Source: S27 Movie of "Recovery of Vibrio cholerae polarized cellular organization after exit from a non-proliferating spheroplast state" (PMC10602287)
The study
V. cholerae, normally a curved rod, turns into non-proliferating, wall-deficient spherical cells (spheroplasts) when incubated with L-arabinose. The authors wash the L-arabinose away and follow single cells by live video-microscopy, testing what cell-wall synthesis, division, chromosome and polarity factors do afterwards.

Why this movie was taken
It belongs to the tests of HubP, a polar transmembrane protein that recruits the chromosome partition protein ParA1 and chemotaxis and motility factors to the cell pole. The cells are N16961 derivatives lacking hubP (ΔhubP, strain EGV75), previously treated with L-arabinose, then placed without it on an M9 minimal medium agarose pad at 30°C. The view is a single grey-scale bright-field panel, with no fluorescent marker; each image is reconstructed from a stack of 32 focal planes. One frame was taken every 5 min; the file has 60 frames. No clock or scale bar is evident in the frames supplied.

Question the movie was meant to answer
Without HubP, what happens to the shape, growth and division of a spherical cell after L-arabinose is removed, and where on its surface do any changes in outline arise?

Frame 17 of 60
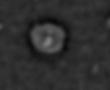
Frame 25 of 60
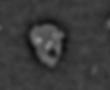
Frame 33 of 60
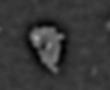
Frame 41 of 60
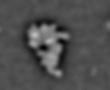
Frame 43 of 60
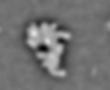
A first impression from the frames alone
The engulfed pocket seems to pass its content sideways: it closes at one end and a recess opens on a different flank. Seen: the notch closes at the end opposite the crown, leaving a round dark hole (frames 25-29). In frame 31 the hole narrows, and a weaker dark patch already lies on the other side of the bar-shaped body. By frame 33 the hole is gone and only the flank-side patch remains. It darkens and opens at the flank (frames 36-41), which was already indented by frames 27-29. Both patches coexist briefly, so this looks like a hand-over rather than one hole filling and an unrelated fold forming. Inference: presumed periplasmic fluid drained under or over the cytoplasm, or through a hidden channel, to a weak site on the flank. If the prongs had truly fused into a ring, opening on another side would need a second membrane rearrangement. Overlapping, unfused prongs are the simpler reading. The recess later becomes the main cleft that organises the branched cell, so this drainage may set the final architecture.

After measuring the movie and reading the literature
Trapped pocket fades while another groove opens
As a round cholera cell regrows its wall, a trapped dark pocket fades just as a groove opens on another side, but whether fluid passes from one to the other cannot be told without a marker, and three marked cells gave mixed answers.

The test that would decide this, a periplasmic marker or z-slices in S27 itself, does not exist. What follows separates what is seen from what is inferred.

When these wall-deficient cells regrow, the swollen periplasm on one side is surrounded by cytoplasm, giving a dark hole in bright field. In S27 (one cell) the hole is sealed at frames 26-31 and gone by 33, while a flank patch appears at 30 and is as deep as the outside rim by 36. The sequence is real; drift and splicing do not explain it. One detail needs correcting: the patch is continuous with the outside rim from frame 30, not from 36-41, and cell-bright material separates it from the hole. It also grows darker in total than the hole ever was, and another notch deepens alongside. That favours an ordinary cleft opening from outside while the pocket loses contrast.

Three periplasm-marked movies give mixed evidence. S2 reproduces the S27 pattern: a sealed hole fades with its label still in place, and the recess on another side deepens unlabelled until label arrives as a vesicle. S3's recess also deepens unlabelled, but its pocket was never sealed. S1 goes the other way: its pocket spreads within about four frames along the left flank and tip, and that flank later indents as the label thins. So the pattern without fluid transfer is seen in 1 of 3 marked cells, and sideways spread in 1 of 3. Label totals drift and clip, so they cannot prove conservation. The marked cells are not the ΔhubP strain.

I therefore put two overlapping events at about 0.6, and sideways passage, the first reader's idea, at about 0.23. Its refinement that the flank was a weak site, and that drainage sets final shape, is untested.

The firmest general point is narrow: in 3 of 3 marked cells the vesicle appeared on a side other than entry, roughly 45-65 min after the hole was lost. Its mechanism is untested, and S27 may or may not share it; a faint body in its cleft around frames 50-56 is undecided.

The source paper already reports engulfment followed by vesicle extrusion, shows exit on another flank in Fig 1A and FtsK at a distant extrusion site in Fig 3C, and shows this very cell in Fig 6A. What it does not discuss in the text read is the exit side and delay. The relevant prior study it cites (reference 49) was not located, so newness is uncertain and interest is low.

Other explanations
1. Sideways passage of pocket fluid to the flank, as proposed: about 0.23. For: S27's crossover at frames 31-32; S1's spread along a flank that later indents. Against: bright barrier and early opening to outside in S27; S2. Passage above or below the barrier cannot be excluded in projection.
2. Prompt expulsion at the flank, the recess being its scar: about 0.08. For: vesicles leave on other sides in 3 of 3. Against: no vesicle seen in S27 at frames 30-41; in the marked cells release came about 65 min (S1, frames 41 to 54), 45 min (S2, 54 to 63) or 55 min (S3, about 62 to 73) after the hole was lost.
3. One wide pocket partly covered by the moving bar: about 0.07. For: the bar turns, and images are reconstructed from a z-stack. Against: the patch joins the outside rim.
4. Drift, splice or display artefact: under 0.02.

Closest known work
PMC10602287 (source, opened): nearest. Same engulfment followed by vesicle extrusion with a periplasmic marker. Left over: the exit side and delay, here measured in only 3 cells of its own movies.
PMC4401780 (opened, keyword passages): antibiotic-made V. cholerae spheres have the periplasm condensed in one compartment that pushes cytoplasm aside; no engulfment or exit during recovery in the passages read.
PMC7264237 (opened, keyword passages): large periplasm and vacuoles in enlarged Lelliottia spheroplasts; growing wall-inhibited cells, not engulfed periplasm later shed.
The source's reference 49 (V. cholerae recovery after cell-wall antibiotics) was not found by my searches and not read, so newness is uncertain.

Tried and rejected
Thresholded hole segmentation missed the flank patch, so barrier heights were used and repeated in S1-S3. My first reading, that no marked cell showed fluid going sideways, was withdrawn after a check: S1 did. My use of S1 as a control for an opening recess was also withdrawn, because its exit site was already outer rim. Equal dark mass in hole and patch was rejected, because the patch outgrows the hole. Strict conservation of red could not be shown (clipping, single plane). Whether the S27 cleft holds a vesicle, and whether the cleft sets final architecture, could not be tested from one unmarked cell.

